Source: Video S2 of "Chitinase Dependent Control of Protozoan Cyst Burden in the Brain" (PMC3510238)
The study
Toxoplasma gondii forms long-lasting cysts in the brain, packed with the slow-replicating bradyzoite form of the parasite. The authors isolate cysts (Me49 strain) from brains of chronically infected mice, culture them with or without mouse bone marrow-derived macrophages (BMDM), with various treatments, and film them to study how macrophages and cysts interact.

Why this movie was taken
It is the condition with no BMDM added, for comparison with the other cultures. Cysts were kept in 96-well plates at 37°C, 5% CO2 on an automated imaging microscope. The image is a single greyscale transmitted-light view with no fluorescent marker. The paper describes cysts as distinctly spherical; it does not identify the other objects in view, and cysts came from a brain suspension. One picture every 10 min; the caption says 14 h, but the file has 75 frames, which at that interval is about 12.3 h, so total duration is unsure. No clock or scale bar is visible in the frames seen.

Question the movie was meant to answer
What happens, if anything, to a cyst's shape, outline and contents over many hours in culture without added macrophages?

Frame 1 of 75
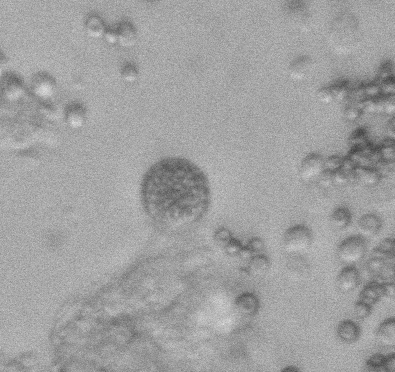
The granular sphere is almost certainly the Toxoplasma cyst, an intact store of slow-replicating parasites freed from mouse brain. In the brain, a cyst usually sits inside a neuron, where bradyzoites lie packed in a matrix behind a sugar-rich wall that the parasite builds beneath its vacuole membrane [PMC3873430]. That wall holds the parasites together and shields them. Bradyzoites were long called dormant, but they stay metabolically active and can divide inside the cyst [PMC12306163], and this slow turnover lets the infection persist.

Here the cyst has a smooth, unbroken, nearly circular outline, and its densely mottled interior fits tight packing of bradyzoites, though single parasites cannot be resolved. The paler contents on one side may be relief shading, since many neighbouring bodies are shaded the same way, so I would not read them as a loss of parasites.

A broad, translucent mass lies next to the cyst, probably brain tissue carried over in the suspension. The small round bodies, single or clumped, could be blood cells, other brain-derived cells or lipid droplets. No macrophages were added, but this view cannot exclude a few host cells from the brain.

The experiment asks whether the wall and contents hold on their own. Bulging, collapse, thinning contents or escaping parasites would show that cysts can fail without added macrophages; an unchanged sphere would show stability over this period.

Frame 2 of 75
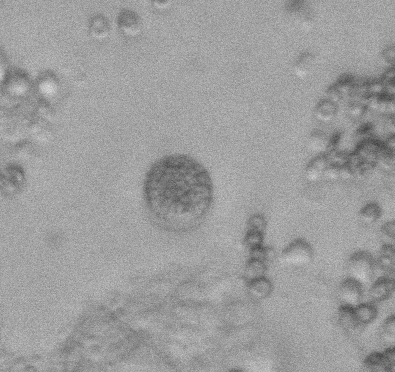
The cyst stays whole over this first 10 minutes while the loose material around it rearranges. Its wall still makes a smooth, closed outline, and no parasites are seen outside it. The edge facing the tissue is now easier to trace, with a pale crescent between it and the densely mottled contents. That crescent could be relief shading or a slight change in focus, or a region holding fewer bradyzoites; one frame cannot separate these, and I would not call it swelling or loss.

The translucent mass has drawn away, leaving a clear gap, so it was probably not firmly attached to the cyst. The small bodies nearby now form a short chain, and others have shifted in different directions, so stage movement alone cannot explain it. Settling and fluid currents in a freshly placed well are the likeliest cause; crawling cells are possible, but 10-minute sampling cannot show it. None of this has visibly disturbed the cyst.

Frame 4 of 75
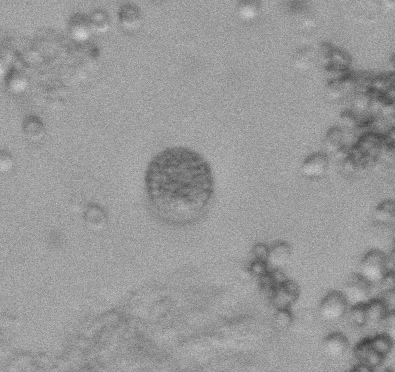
The cyst holds its form for another 20 minutes: its wall remains a closed, smooth outline of unchanged size, and the contents stay densely mottled with no parasites visible outside. It has drifted slightly away from the tissue as a whole, without deforming, so it is probably loose in the medium. The paler crescent persists on the same side, making a momentary focus change less likely. Since the small bodies are still shaded in that direction, relief shading remains a good explanation, and the crescent is not evidence that bradyzoites are being lost.

The surrounding bodies are gathering. The chain bends into a compact cluster, a larger round body comes to rest against it, and another small group ends up beside the big clump. Their surfaces are probably sticky, perhaps from membrane or myelin debris, with currents or settling bringing them together; active crawling is not excluded. None visibly attaches to the cyst, so nothing here suggests host cells are engaging its wall.

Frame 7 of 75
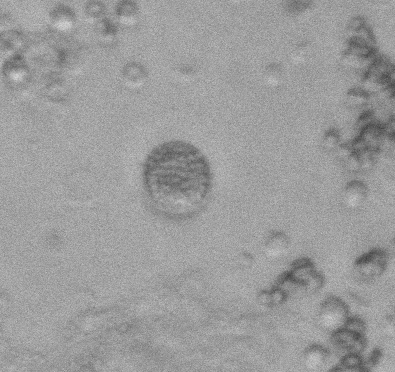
The cyst stays sealed and keeps its size through this half hour, with no bradyzoites visible outside the wall. Its contents now show fine, roughly parallel streaks rather than plain mottling. Bradyzoites are slender and crescent-shaped, so the streaks may be packed rows of them brought into view by a slight rotation of the floating cyst or a focus change. Parasites moving inside are possible, but nothing here shows it. The pale crescent keeps its side and extent, so the contents are not visibly thinning.

The neighbouring chain of small bodies swings round as a unit, mostly in the last 10 minutes, while the larger body beside it is left behind. The chain members therefore hold together, but the larger body was only weakly attached, if at all, so my earlier suggestion of general stickiness was too broad. Another round body drifts close to the cyst and is then gone from its side, with no sign of attachment. This fits passive drift better than host cells seeking out the wall.

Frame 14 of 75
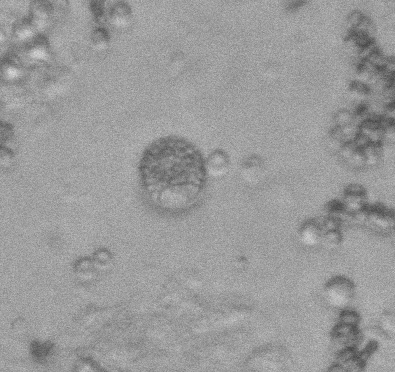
The cyst stays sealed and holds its size over these 70 minutes, but its contents look rearranged. The parallel streaks give way to coarser mottling by about frame 13, and the pale zone now meets the packed parasites at a sharper border. Relief shading alone explains that border poorly, so my earlier reading of the crescent was probably too simple: it may be a real pocket of matrix with few bradyzoites. Slow rotation of the floating cyst or a focus shift could bring it into view; parasites shifting inside is possible. With an intact outline and no parasites visible outside, I see no evidence of leakage.

A small round body touches the cyst's tissue-facing edge at frame 13 and is gone from there 10 minutes later, when one, perhaps the same, lies against its flank. Neither contact dents the wall. Nearby, the chain joins an elongated body by frame 9 and stays joined while bending and bunching up, so some contacts do last.

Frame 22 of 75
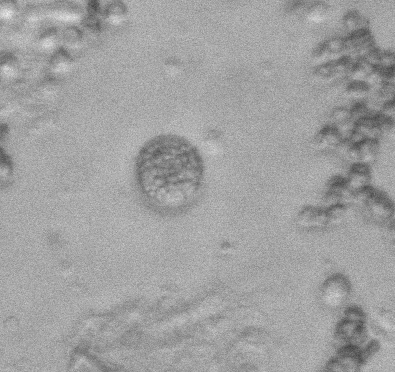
The cyst wall keeps its contents enclosed for another 80 minutes: its outline stays smooth and round, its size is unchanged, and no parasites are visible outside. The cyst has also stopped drifting, so it has probably settled. Inside, the sharp border around the pale pocket lasts through the first part of the interval, then blurs as mottled texture extends into it. My proposed parasite-poor pocket is therefore less secure; a focus shift could alter the view, though rearrangement of bradyzoites is possible.

Contacts with the wall remain brief. The body on the cyst's flank shifts along it at frame 15 and is gone from there at frame 16, when one body, perhaps the same, touches the tissue-facing edge; by frame 17 the wall is clear. A short chain meets the edge at frame 18 and is clear of it 10 minutes later. None of these leaves a dent. A blurred body, probably at another height, drifts slowly closer without clear contact. By contrast, the neighbouring clump gains bodies that stay from frame 18 onward, so these bodies probably adhere to each other more readily than to the cyst wall.

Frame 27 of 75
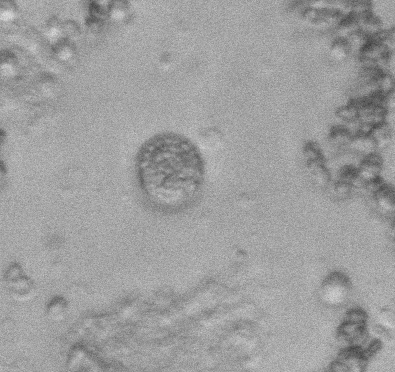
The cyst remains a sealed store of parasites over these 50 minutes, with the same size, a smooth round outline and no parasites visible outside its wall. Inside, the mottling changes in detail from frame to frame while the paler zone stays at the tissue-facing side. That fits slight rotation or focus change as well as small shifts of bradyzoites, and gives no sign of the contents thinning.

The blurred body hovers beside the cyst, shifting back and forth without denting the wall. It probably lies at another height, so its closeness does not establish attachment.

The neighbouring clump is less stable than I suggested: a chain at its edge swings toward the cyst by frame 23, and its outer part appears separate at frame 25, then lies against the clump again. Its upper part shifts away from the cyst at frame 27. Contacts between these bodies are therefore probably weak and reversible, and currents could drive the movements, though host-cell motility remains possible.

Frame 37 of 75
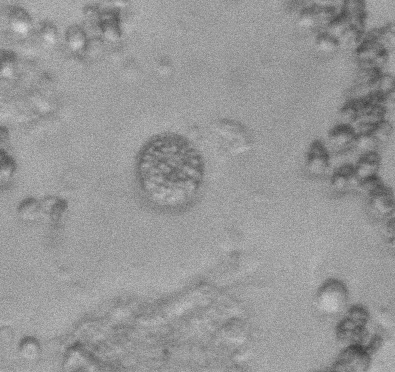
The cyst remains a closed, round store of bradyzoites after another 100 minutes, with no change in size and no parasites visible outside its wall. Its mottling briefly forms oblique streaks around frames 32–34, then breaks into distinct grains that extend into the paler zone, which weakens the idea of a fixed parasite-poor pocket. The pattern changes gradually and without turning or sliding as a whole, so small shifts of parasites or a slow focus change fit better than a rolling cyst. The contents also look slightly paler against the medium, which settling into focus could cause. The cyst holds its position while smaller bodies travel.

A small angular body, if it is the same one throughout, approaches until frame 33, stopping about a third of a cyst diameter short of the wall. It backs away from frame 34 and lies beside a second body by frames 36–37. Its changing outline could mean a crawling host cell, but tumbling debris would look similar.

From frame 35, a larger translucent body lies beside the cyst. It may be a thin host cell or membrane debris at another height; the wall beside it is not indented, and contact is unproven.

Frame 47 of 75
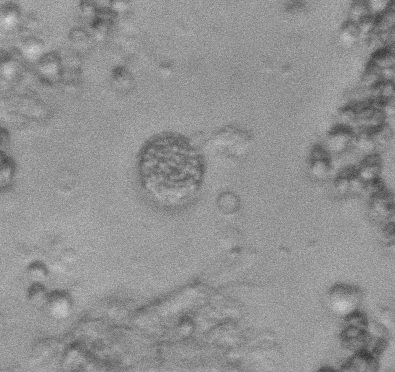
The cyst is still holding its bradyzoites behind an intact wall after another 100 minutes: it stays round, keeps its size and place, and shows no parasites outside. Its coarse grains give way to finer, winding streaks, while the paler zone remains on the tissue-facing side, so there is no sign that the contents are thinning in this interval.

The translucent body beside the cyst stays put throughout, with a fainter outline between it and the wall, while small bodies elsewhere come and go within 10–20 minutes. It has therefore probably settled or adhered to the well floor or the cyst. Little change in its shape argues against active spreading or engulfment, and the wall is not dented.

The upper part of the large clump pulls back from the cyst, mostly by frame 42, while its lower part barely moves, so the clump is probably anchored only in places. A large body resting by the lower clump, round for hours, looks flattened at frame 47; it may be tilting or deforming. A smooth, round body appears near the cyst at frame 46 and is still there at frame 47. It is too large and round for a free bradyzoite, and may be a drifting vesicle or cell; its origin is not visible.

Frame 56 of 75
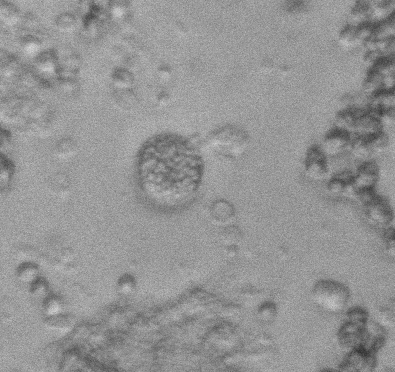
The cyst wall continues to hold the bradyzoites in after another 90 minutes: the cyst is round, unchanged in size and position, with no parasites visible outside. Fine, winding streaks slowly become blunter grains, but the mottling stays dense and the paler zone stays on the tissue-facing side. The pattern changes in place, so small parasite movements or a focus change fit better than a turning cyst.

A small round body, probably the same one throughout, sits at the tissue's tip at frames 49–50, comes up against the cyst's edge at frame 51 and is clear of it by frame 52. It meets the tissue-facing edge again, more closely, at frame 54, leaves by frame 55 and ends up near the tissue. Neither visit leaves a dent or lasts, so the wall does not visibly hold it; drift or crawling could bring it back.

The large body by the lower clump now clearly changes outline: tall at frame 52, a low, wide dome at 53, narrow at 54 and slanted at 56. A deforming host cell would explain this, though a lopsided body turning in place could too.

The smooth round body lingers near the cyst, only wavering, so it is probably settled or loosely tethered. The translucent neighbour also stays, without spreading around the wall, which again argues against engulfment.

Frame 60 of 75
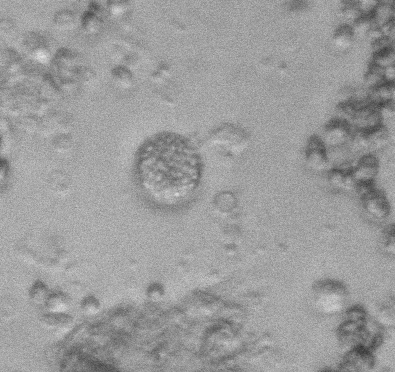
The cyst remains a sealed store of bradyzoites over these 40 minutes, with the same round outline, size and position and no parasites visible outside its wall. Its blunt, winding texture barely changes; grains look brighter at frame 60 mainly because the whole field brightens then. It shows neither growth nor death of the parasites.

Two small bodies, if I am following the same ones, move along the tissue's border in the same direction through frame 58, one of them coming from its far side. Their paths then diverge, and both end close to the tissue. A shared current fits the first part, but crawling or rolling is possible. The nearby chain holds its three members until frame 59, then appears as two, so one has probably detached or overlapped another.

The large body by the lower clump goes on deforming, slanted and cornered at frame 58, rounder at 59 and flat-topped at 60, while the clump itself barely changes. A live, loosely anchored cell is therefore plausible. The cyst's two close neighbours stay without spreading over its wall, so there is still no sign of engulfment.

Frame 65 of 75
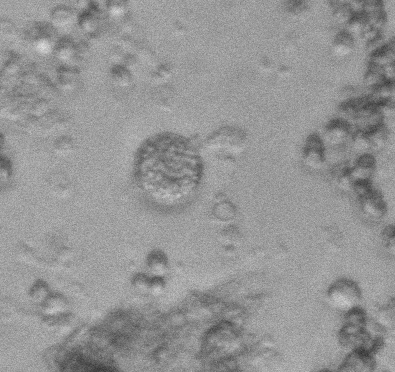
The cyst still holds its bradyzoites securely over these 50 minutes: it keeps its round outline, size and position, with no parasites visible outside. Its winding texture alters only slightly, which gives no sign of lasting change.

The small bodies beside the tissue now behave more like motile cells. The one that had come along the tissue border to lie near the chain leaves it after frame 61 and travels a little over one cyst diameter in 10 minutes. It stops short of the wall at frame 62, then turns back toward a second body. The two lie close at frame 63 and separate by frame 64, and three bodies are clustered at frame 65; where the third came from is not visible. The chain's two remaining members hardly move, and the travellers' paths differ, so a uniform current fits poorly. My earlier preference for drift now looks too strong: these may be crawling leukocytes, since CD45-positive leukocytes enter infected mouse brain and move within it [PMC9765297], though local eddies remain possible. None reaches the cyst, and its two close neighbours do not spread over it.

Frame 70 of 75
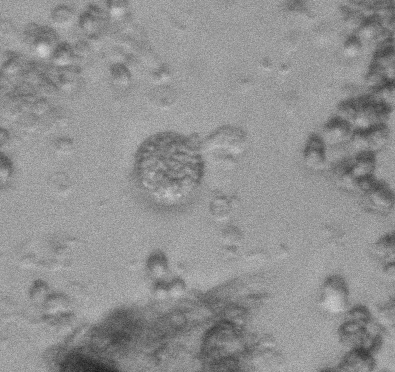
The cyst continues to hold its bradyzoites in: after another 50 minutes the wall is round, unchanged in size and position, with no parasites visible outside. Winding streaks grade into slightly blunter grains, as before, and packing stays dense.

The case for host cells around it strengthens. The large round body beside the lower clump changes shape more strongly: it leans and lengthens at frame 66, narrows at frame 67, forms a low dome standing away from the clump at frame 68, rounds up again by frame 69 and is tall and narrow at frame 70. This resembles a deforming, loosely anchored cell, perhaps a brain macrophage or leukocyte, although a lopsided body rocking in place could give similar outlines.

The tissue fragment darkens while the clumps do not, so it may be compacting, thickening or shifting in height. Beside it, two small bodies leave their third partner at frame 66, reach the tissue edge, then return as a pair to touch it by frames 69–70. Crawling or loose tethering could explain this. None of these reaches the cyst, and its two close neighbours still do not engulf it.

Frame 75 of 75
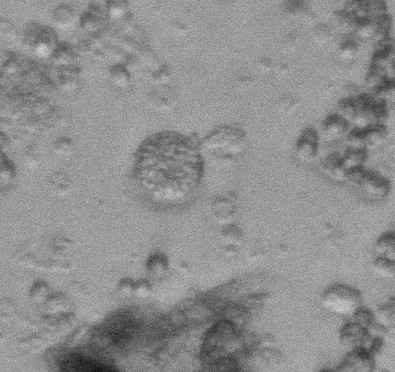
The cyst reaches the end of the recording still a closed store of bradyzoites: it is round, the same size to within a few per cent, with no parasites visible outside. Its grains stay dense, and the paler zone again has a fairly sharp border, so that border comes and goes without leakage. The contents do stand out from the medium about 40% less strongly than at the start, a change that had levelled off hours ago. Settling into focus could cause this, as the grain also became clearer, but a modest loosening of the packing cannot be excluded.

The large body by the lower clump narrows to a blunt cone at frame 72, rounds up by frames 73–74 and flattens into a broad dome at frame 75. A rigid body rocking in place would hardly make all these outlines, which strengthens the case for a live, deforming host cell. Near the tissue, which keeps darkening, the small pair swings around its partner at frames 71–73, then separates but stays paired, as weakly adhering cells might.

Neither reaches the cyst, and its close neighbours never engulf it. This cyst therefore needed no added cells to stay structurally intact over this period, although parasite viability was not measured.

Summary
A Toxoplasma cyst is a long-lived store: slow-replicating bradyzoites lie packed in matrix behind a sugar-rich wall that the parasite builds inside its host cell [PMC3873430]. Here a cyst freed from mouse brain kept that organisation through the recording (about 12.3 h at the stated interval). It moved about a quarter of its diameter away from nearby tissue during the first hour and had settled by about 2.5 h (frame 16). Its wall stayed round and closed, and its diameter varied by only a few per cent.

The packed contents changed in texture, from mottling to streaks at 1 h (frame 7), distinct grains at 6 h (frame 37) and winding streaks at 7.7 h (frame 47). Their contrast with the medium fell by about 40%, almost all before 7.5 h, while neighbouring clumps kept theirs. As the grain became clearer at the same time, settling into focus is a likely cause. A paler zone persisted on the tissue-facing side; it may be relief shading, sparse parasites or both.

Small bodies touched the wall only briefly. A translucent neighbour arrived near 5.7 h (frame 35) and stayed. From about 7.7 h (frame 47) a large nearby body began to change shape, and from about 10 h small bodies travelled and paired, as live host cells might, but none engulfed the cyst. The tissue fragment darkened from about 9 h, for reasons the movie does not show.

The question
Without added macrophages, this cyst stayed structurally intact: its outline remained round, smooth and closed, its size barely changed, and no parasites appeared outside. Frames 1, 7, 37, 60 and 75 show this, and frames 13–14, 16, 18 and 54 show brief contacts that left no dent. Failure would have been visible: in the study's movie of cysts with macrophages and chitinase, a granular cloud spills from the cysts, and in its movie with untreated macrophages a round cyst loses its outline within a mass of cells.

The movie answers clearly for shape and outline, but only partly for contents. Texture and contrast change, yet focus and parasite movement cannot be separated, and viability or slow replication cannot be judged. It is one cyst, and possible host cells from the brain mean the culture may not be cell-free. Alone, it cannot show what added macrophages would do.

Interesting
1. The cyst's contents slowly change texture (frames 7, 37, 47) inside a stable wall. After the cyst settles, the pattern is still recognisable an hour later and does not turn or slide as a whole, so rolling is an unlikely cause. Bradyzoites may shift in the matrix; they can become motile inside intact brain cysts when stimulated in other work [PMC8683080]. A slow focus change is equally plausible, and my confidence is low. Fluorescent bradyzoites and a wall lectin, imaged in fast 3D stacks, would separate these.

2. Host cells from the brain may survive in this culture. Small bodies travel, turn back and pair (frames 62–75), and the large body by the lower clump, round for about 7 h, repeatedly deforms (from about frame 47, most strongly at 66–75). My confidence is moderate for live cells and low for their type. CD45 and Iba1 staining, a viability dye and faster imaging would test this.

3. The translucent neighbour stays from frame 35 and seems to abut the cyst at frame 75, without indenting it. It could be a cell or membrane held by the wall, or one merely settled nearby; my confidence in true contact is low. Gentle flow plus membrane and wall labels in 3D would test adhesion.

